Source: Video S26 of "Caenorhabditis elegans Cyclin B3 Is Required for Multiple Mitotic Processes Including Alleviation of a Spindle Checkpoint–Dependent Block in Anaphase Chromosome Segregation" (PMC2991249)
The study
The authors deplete CYB-3, a B-type cyclin, by feeding worms bacteria that express double-stranded RNA. They film the one-cell embryo and test what CYB-3 does in cell division, and whether it is related to the spindle assembly checkpoint and to the microtubule motor dynein.

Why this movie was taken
It is part of a set comparing dynein in embryos given different RNAi treatments. This one-cell embryo comes from an OD203 hermaphrodite fed cyb-3 RNAi bacteria mixed with control (empty vector) bacteria. Green is GFP::DHC-1, a tagged dynein heavy chain; brighter green means more tagged dynein. The strain also carries mCherry::histone H2B (chromosomes), but this file appears to show only the GFP channel. Single panel, spinning disk confocal, 60x lens; parts of neighbouring embryos are in view. The methods give 30 s between images and 1 µm z-sections for live imaging; no clock or scale bar is visible. Playback is 2.5 frames per second.

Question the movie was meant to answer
Where is dynein heavy chain in the one-cell embryo over time when CYB-3 is depleted?

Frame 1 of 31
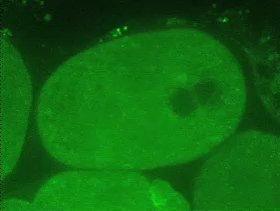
This is a *C. elegans* zygote late in its first cell cycle, with the maternal and paternal pronuclei side by side, just meeting or newly met. They appear as two round areas that exclude GFP::DHC-1, as expected while the nuclear envelopes still keep this very large motor out. Pronuclei normally meet in the posterior half, so the end nearer them is probably posterior.

Dynein walks toward microtubule minus ends. In normal zygotes it draws the pronuclei together, helps centre and rotate the pronuclear-centrosome complex, and pulls on astral microtubules from the cortex. After envelope breakdown it also works at kinetochores and spindle poles. CYB-3 activates CDK-1 during mitosis; with it depleted, the movie asks where dynein goes as the cell tries to build a spindle and separate its chromosomes.

For now most dynein is spread through the cytoplasm, with no clear enrichment on the nuclear envelopes or cortex. A faint brighter patch beside the pronuclear junction is probably dynein around a centrosome; a second, weaker one may lie on the opposite side. No spindle or kinetochore signal is visible, so this is the pre-mitotic baseline. An adjoining embryo has a brighter dynein-rich structure, perhaps mitotic, but its stage cannot be judged here.

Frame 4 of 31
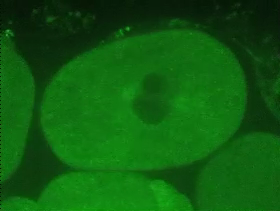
The pronuclear-centrosome complex is centring and rotating, so the zygote is setting up its future spindle along the long axis. Over about 90 s, at the stated interval, the joined pronuclei travel from the posterior region to near mid-cell, slowing toward the end. The line joining them swings from roughly lengthwise to nearly crosswise, turning fastest midway. This puts the two faint GFP::DHC-1 patches at opposite sides of the pronuclear junction, one toward each end of the cell, which strengthens the earlier reading that they mark a centrosome pair.

In normal zygotes, dynein drives this by pulling on astral microtubules from the cytoplasm and cortex. The movement suggests that enough pulling force remains under this cyb-3 RNAi, although a control is needed to compare speed.

The pronuclei still exclude dynein, so their envelopes remain effective barriers. They look larger, probably from nuclear growth, though focus could contribute. No clear envelope, cortical or kinetochore enrichment is visible yet.

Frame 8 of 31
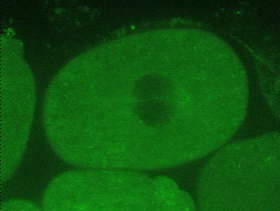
The zygote is holding in prophase: its joined pronuclei are centred, aligned and still closed. Over about 2 min at the stated interval, the complex barely moves, and a last small turn leaves the line joining the pronuclei almost crosswise, so the future spindle axis lies along the cell. Pulling forces on the two asters are probably near balance.

The smaller pronucleus expands early in the interval until it nearly matches its partner, consistent with nuclear import and swelling before mitosis, although focus may contribute. Both pronuclei still exclude GFP::DHC-1, so envelope breakdown has not clearly begun. Faint specks along the rims and junction are too weak to show dynein recruitment there.

The centrosomal patch on the probable posterior side persists but fluctuates, while the opposite one fades, perhaps by leaving the focal plane. General dimming is probably bleaching rather than dynein loss. In the study's control embryo the envelopes opened about 2–2.5 min after the pronuclei met; here they are still closed at 3.5 min. That hints at slow mitotic entry without CYB-3, from one embryo of each.

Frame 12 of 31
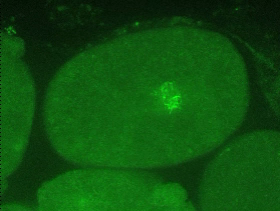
The zygote has entered mitosis, and dynein is loading onto its chromosomes. GFP::DHC-1 exclusion weakens first, then is lost about a minute into the interval, so the pronuclear envelopes have become permeable. Faint dynein threads appear at both pronuclear sites. Within the next 30 s they brighten sharply into rods and curves in two groups, probably the maternal and paternal chromosome sets, which then draw into one compact cluster.

*C. elegans* chromosomes are holocentric, with kinetochores running along their length, so the curved lines fit kinetochore dynein better than pole or astral signal; the chromosome channel would settle this. In other work, the RZZ complex and Spindly (SPDL-1) recruit dynein to unattached kinetochores. Loading therefore clearly occurs under this cyb-3 RNAi, but the cluster is not yet an ordered metaphase plate.

The chromosomes also shift modestly toward the probable posterior, perhaps through unequal cortical pulling. Centrosomal patches are no longer distinct.

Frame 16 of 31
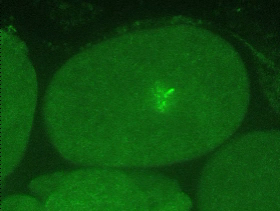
The chromosomes are trying to align, but over about 2 min at the stated interval the zygote neither finishes a plate nor separates them. Most of the GFP::DHC-1-marked set narrows quickly into a ragged crosswise band, consistent with microtubules gathering chromosomes toward the spindle equator. Separate threads give way to patches as the chromosomes crowd together, yet dynein on them stays near 1.6 times the cytoplasm, with no sign of the stripping that normally follows attachment. The study's control embryo peaked lower, near 1.3 times, with dynein spread over the whole metaphase spindle.

One dynein-rich rod juts from the band toward the probable posterior pole for at least 90 s. It swings and shortens somewhat but stays attached, and brightens slightly relative to the cytoplasm. The companion recording of this embryo shows only faint histone along it, so it is probably a misaligned chromosome partly out of focus, though dynein on a microtubule bundle is not excluded. In other work, chromosomes lying along spindle microtubules keep dynein on their kinetochores and lose it as they turn to face the poles (PMC11494143).

Kinetochore dynein therefore persists under cyb-3 RNAi, perhaps holding the checkpoint active; this interval cannot show cause.

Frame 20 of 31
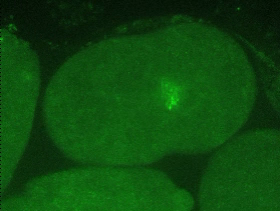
The zygote is starting to cleave although its dynein-marked chromosomes have not separated. The posterior-pointing rod resolves into two short parallel dynein lines, and the companion recording of this embryo shows a strip of histone between them, so it was probably one misaligned chromosome with dynein on both sister kinetochores. It is drawn in over about 90 s, leaving a fairly narrow crosswise band. Within the next 30 s the band becomes a tilted wedge, rather than two sets moving toward the poles; the histone also stays in one mass.

The furrow appears on one side, then indents both flanks near the chromosomes. Furrowing normally follows anaphase, when falling CDK-1 activity and spindle and astral microtubule signals activate cortical actomyosin. The cytoplasm has therefore probably begun mitotic exit, roughly 4.5–5 min after envelope permeabilization, against about 3 min in the study's control embryo. Exit is only modestly late, yet sister separation is blocked. The checkpoint could still be what blocks it: the metaphase arrest after CYB-3 loss is reported to need checkpoint activity (PMC7660922).

GFP::DHC-1 stays on the mass at about 1.6 times the cytoplasm, as if kinetochores retain dynein into furrowing; in the control it fell to the cytoplasmic level on chromosomes about a minute into anaphase.

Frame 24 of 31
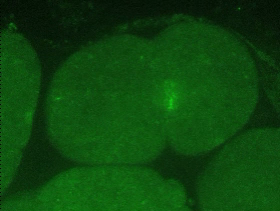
The zygote keeps cleaving while its chromosomes remain unseparated, so cytokinesis and segregation now look clearly uncoupled. Over about 2 min at the stated interval, the furrow deepens from both flanks to similar depths, with the sharper notch on the side that indented first. The waist narrows from roughly 90% to just under 80% of the original width.

The GFP::DHC-1-marked mass quickly tightens from a wedge into a narrow crosswise band, then holds its place near the division plane. It never resolves into two sets moving poleward, although normal anaphase would have moved sisters well apart by this stage. Histone in the companion recording of this embryo also stays in one plate-like mass, so separated chromosomes that have lost dynein are not being missed in this plane. Sister chromatids have not been pulled apart, through failed cohesion release, faulty attachment or weak force; these markers cannot say which.

The band thins, and its dimming is largely matched by the bleaching cytoplasm: dynein on the chromosomes stays near 1.55–1.6 times the cytoplasm. It coincides with the histone mass, which favours retained kinetochore dynein over new midzone recruitment.

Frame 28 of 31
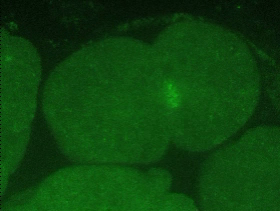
The zygote's chromosomes stay together and its furrow has slowed almost to a standstill. Over about 2 min at the stated interval, the waist narrows by only about 4%, roughly a third of the previous interval's narrowing, while one notch inches inward and the other blunts and shifts toward the probable posterior. An embryo of the same study that also lacked the checkpoint protein MDF-1 closed its furrow within about 2 min of its appearance.

GFP::DHC-1 remains concentrated on a single crosswise mass near the furrow plane, still about 1.5 times the cytoplasm some 9 min after the envelopes became permeable; normal zygotes enter anaphase about 2–3 min after breakdown (PMC3411242, PMC5818066). The mass tilts a little and changes texture, but forms no two poleward sets. No dynein-excluding nuclei reappear, so nuclear re-formation is not evident.

Two states could explain this. Persistent kinetochore dynein fits a prolonged mitotic state, perhaps checkpoint-dependent, with partial cortical contractility. Alternatively, exit began but the unseparated chromosomes, or a missing midzone, left the furrow unsupported. A related cyb-3 embryo with labelled tubulin favours exit: its spindle poles spread and broke up around furrowing while the chromosomes stayed in one plate. CDK activity was not reported in either.

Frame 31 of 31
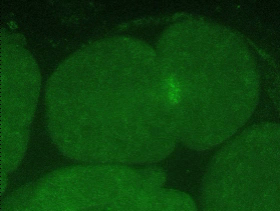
The zygote's cortex is still contractile, while its chromosomes remain unseparated and dynein-rich more than 10 min after the envelopes became permeable. Over about 90 s, the furrow cuts progressively deeper on one flank; the opposite indentation gains no depth and becomes broader. Slow, lopsided ingression thus continues, though the waist is still about 70% of its original width. Local actomyosin is probably still constricting without an effective full ring, possibly because the spindle midzone is absent or the chromosomes are in the way.

GFP::DHC-1 stays on one crosswise band beside the furrow plane, at the same strength relative to the cytoplasm as when the furrow began. Its spots rearrange and sometimes hint at parallel rows, perhaps two kinetochore faces, but no poleward movement follows and no dynein-excluding nuclei re-form.

Across the movie, dynein loads onto the chromosomes under cyb-3 RNAi and stays without anaphase. The study's control embryo showed weaker, mostly spindle-wide dynein that was gone from chromosomes about a minute into anaphase, and an embryo also depleted of the checkpoint protein MDF-1 separated its sisters as it furrowed. That supports a checkpoint-dependent block, from one embryo of each; whether attachment stays unsatisfied or checkpoint silencing fails is not shown.

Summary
Dynein, a minus-end motor, first moves nuclei by pulling on astral microtubules, then loads onto kinetochores once envelopes open. Times assume 30 s per frame, counted from frame 1. The joined pronuclei centred and rotated by about 1.5 min (frame 4), so enough pulling force remained under cyb-3 RNAi. They held in prophase, excluding dynein, to at least 3.5 min (frame 8). The envelopes became permeable at about 4–4.5 min, and by 5.5 min (frame 12) dynein marked curved rods, probably holocentric kinetochores. The chromosomes gathered into a ragged band, with one rod still protruding at 7.5 min (frame 16). That rod was drawn in, and a furrow appeared at about 9 min (frame 19). The furrow narrowed the waist to just under 80% of its width by 11.5 min (frame 24), then slowed and became lopsided. To 15 min (frame 31) the dynein-rich band never split into poleward sets and no dynein-excluding nuclei re-formed. The zygote therefore started cleaving without segregation; cleavage was incomplete when the movie ended.

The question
Dynein is cytoplasmic and excluded from pronuclei, with faint, probably centrosomal patches (frames 1–8). It then concentrates on chromosomes (frames 11–16) and remains on one compact band through furrowing (frames 20–31). The companion recording of the same embryo shows histone under that band in a single mass throughout. Dynein there stays about 1.6 times the cytoplasm to the end, more than 10 min after permeabilization, so the dimming is largely bleaching. Clear, lasting cortical or polar enrichment is absent, though weak pools could be missed.

The study's control embryo differs: dynein spread over the metaphase spindle, peaked near 1.3 times the cytoplasm on chromosomes, and was gone from them about a minute into anaphase, when it marked a spindle pole. CYB-3 depletion therefore does not stop dynein reaching kinetochores; in this embryo it loads more strongly and persists. When MDF-1 was also depleted, another embryo lost most chromosomal dynein by eye and separated its sisters as it furrowed, about 5 min after envelope opening. That matches the reported checkpoint dependence of the arrest (PMC7660922). These are single embryos, and RNAi strength is unmeasured.

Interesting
First, the cortex furrows beside unseparated chromosomes. Furrowing began only modestly late (about 4.5–5 min after permeabilization, against about 3 min in the control). In a related cyb-3 embryo with labelled tubulin, the spindle poles spread and broke up around furrowing while the plate held, then new asters appeared. Partial mitotic exit with sister separation blocked could explain both. I am fairly confident of the uncoupling, less of its cause. Imaging myosin and a CDK-activity reporter with histone, with and without MDF-1, would test it.

Second, one protruding rod brightened relative to the cytoplasm (frames 13–16), then showed two parallel dynein lines with histone between them (frame 17) before joining the band. It was probably a misaligned chromosome with dynein on both sister kinetochores. In other work dynein loading follows each chromosome's orientation (PMC11494143). Confidence is moderate, because histone along the rod was faint before frame 17. Tracking histone, tubulin and MAD-1 or SPDL-1 on single chromosomes would test it.

Third, the chromosomes shifted toward the probable posterior, and the furrow formed off-centre (frames 8–31), without anaphase. Polarity-dependent cortical pulling may still work. Confidence is moderate, as poles and polarity are unmarked. PAR and centrosome markers, with GPR-1/2 depletion, would test it.

